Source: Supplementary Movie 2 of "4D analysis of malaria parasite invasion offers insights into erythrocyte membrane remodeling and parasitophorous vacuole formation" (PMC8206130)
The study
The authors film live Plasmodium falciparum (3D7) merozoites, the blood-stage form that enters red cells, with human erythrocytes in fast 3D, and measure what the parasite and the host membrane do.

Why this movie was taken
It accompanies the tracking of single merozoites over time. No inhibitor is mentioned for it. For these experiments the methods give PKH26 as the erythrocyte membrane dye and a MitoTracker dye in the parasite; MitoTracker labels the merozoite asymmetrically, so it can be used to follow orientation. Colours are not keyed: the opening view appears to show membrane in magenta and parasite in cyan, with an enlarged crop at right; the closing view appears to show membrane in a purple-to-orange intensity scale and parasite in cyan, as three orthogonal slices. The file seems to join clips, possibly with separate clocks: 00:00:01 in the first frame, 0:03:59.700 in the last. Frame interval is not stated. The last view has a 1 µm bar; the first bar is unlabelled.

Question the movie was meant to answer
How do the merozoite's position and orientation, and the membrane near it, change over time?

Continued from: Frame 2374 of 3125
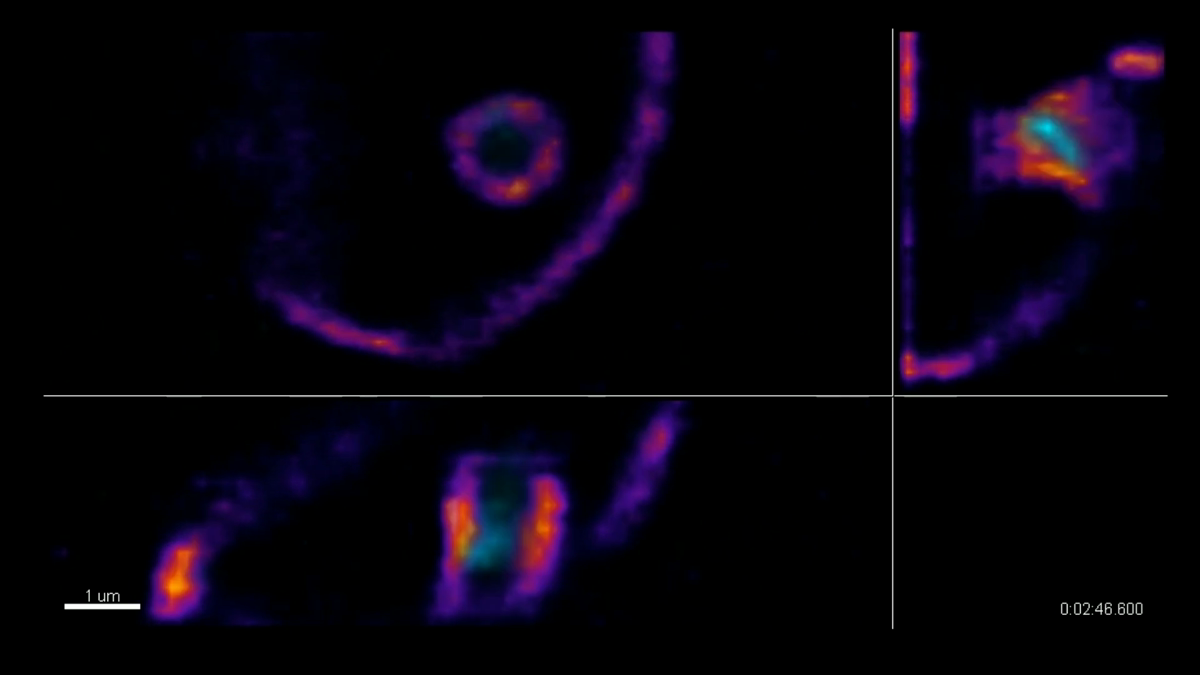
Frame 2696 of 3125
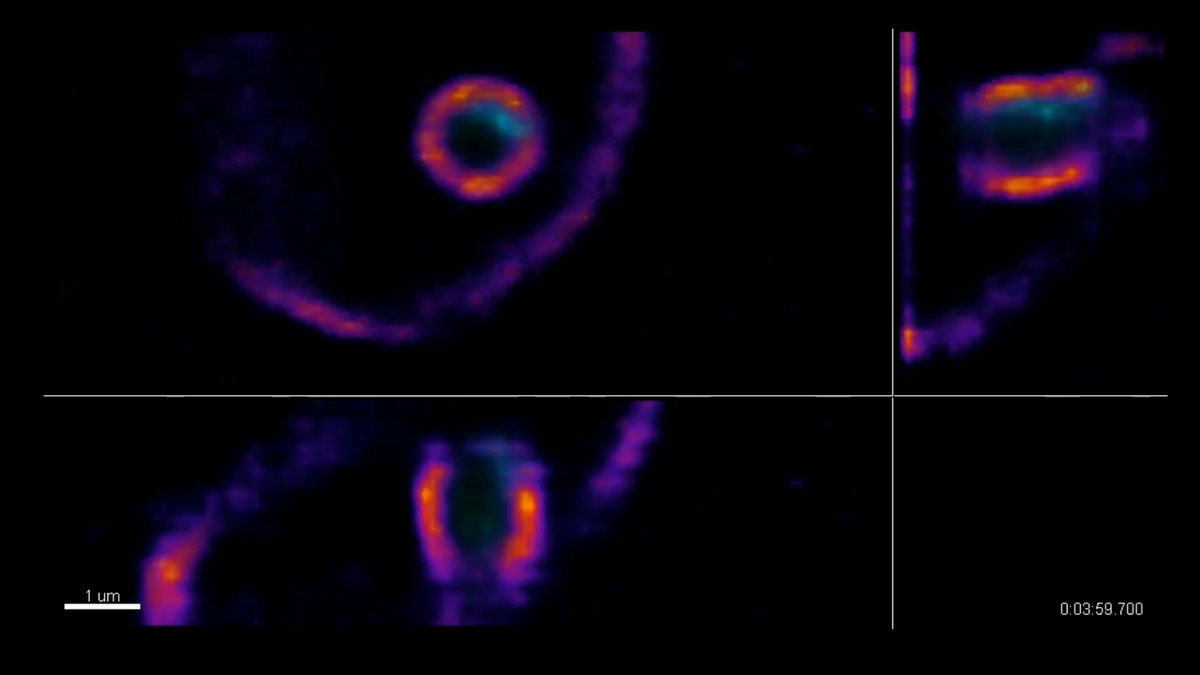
The merozoite is still moving three minutes after enclosure. MitoTracker crosses obliquely at 2:55, lies along one flank at 2:56, crosses again at 3:10 and often favours the side toward the nearer rim from 3:22. At 3:56 it is oblique on that side, yet by 3:59 it lies along the opposite flank, so the swing has not clearly narrowed. Residual actomyosin probably keeps it rocking and turning; rapid turns between these moments would be missed.

The vacuole keeps changing shape with it. PKH26 again caps its surface-facing end at 2:56, when MitoTracker lies along the flank, it becomes a plump oval at 3:22, and by 3:59 it is barrel-shaped with an even ring in cross-section. A pliable membrane following a parasite that tilts and realigns would do this. The cap supports closure, but it comes and goes in section and PKH26 still trails beyond that end, so a neck and the adjacent host face remain indistinguishable.

The erythrocyte drifts together with its vacuole and shows no spikes in these sections. Because the same cell's full outline became angular in the first clip, this only shows that thin sections near the vacuole miss the host's shape change.

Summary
A *P. falciparum* merozoite enters an erythrocyte apical end first, probably by actomyosin pulling it through a tight junction while host membrane becomes its vacuole. Four merozoites do this here, in three erythrocytes; the fourth example, in three-dimensional and orthogonal views, shows the first cell again.

The first crosses the erythrocyte surface (1 to 25 s), then PKH26 gathers at its MitoTracker-poor end (29 s) and rings it by 36 s; on the other views' clock, cup and ring come at about 32 and 42 s. The second travels along the host, deforms it at 12 s and is nearly ringed by 33 s. In the third clip one merozoite is cupped from about 9 s and enclosed by 22 s, and another enters the same cell from 56 s to about 1:04.

Enclosed parasites then reorient, still at 2:17 in the first clip and up to 3:59 in the sections; the second's turning narrows to rocking after about 2:46. Two hosts become angular or spiky, the first from about 1:15 to 1:20 and the second from about 1:27. The doubly invaded one shows only a flank point and a faint tag. No lysis is seen.

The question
The movie answers it partly. Position is clear: merozoites move over the surface, stop and become enclosed (frames 239, 589, 1576, 2045). Orientation is fairly clear: the MitoTracker-rich end trails during entry and can keep that position for several seconds after wrapping, then changes flank repeatedly, spinning or rocking inside the vacuole (frames 239, 589, 1198, 1240, 2374, 2696). Frame 1240 shows near-reversal within about two seconds, so slower samples cannot give rate or direction of turning.

Nearby membrane folds, cups and becomes a PKH26 ring within about 10 to 20 s (frames 589, 1086, 2045), then flexes around the parasite. The apex itself is unlabelled. The movie's title places spinning after vacuole sealing, and a PKH26 cap recurs at the surface-facing end in section, but sealing is not resolved even there.

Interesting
First, two merozoites turn out of step inside one erythrocyte, and the second holds its entry orientation for about 15 s after wrapping before it swings. This could mean each parasite's own motor, freed from the junction, drives turning. I am fairly sure of the independence, less of the cause. Test with a junction marker such as RON4 and conditional myosin A loss or an actin inhibitor added after entry.

Second, echinocytosis varies. Two singly invaded hosts deform about 40 to 55 s after enclosure, within the 30 to 70 s reported elsewhere (PMC3515438), while a doubly invaded one has not formed clear spikes by 1:45, over 80 s after its first enclosure. Neighbours of the spiky cell stay smooth. Host calcium handling or parasite secretion may set a threshold. Confidence is moderate, because records are short and hosts few. Test with a calcium reporter, chelation and longer recordings.

Third, in the last sections vacuole PKH26 looks brighter than the rim. The vacuole could concentrate lipid, or dye might transfer to the parasite membrane; curvature and blur could also explain it. Confidence is low. Test with quantified host lipid dyes and a separate merozoite surface label.

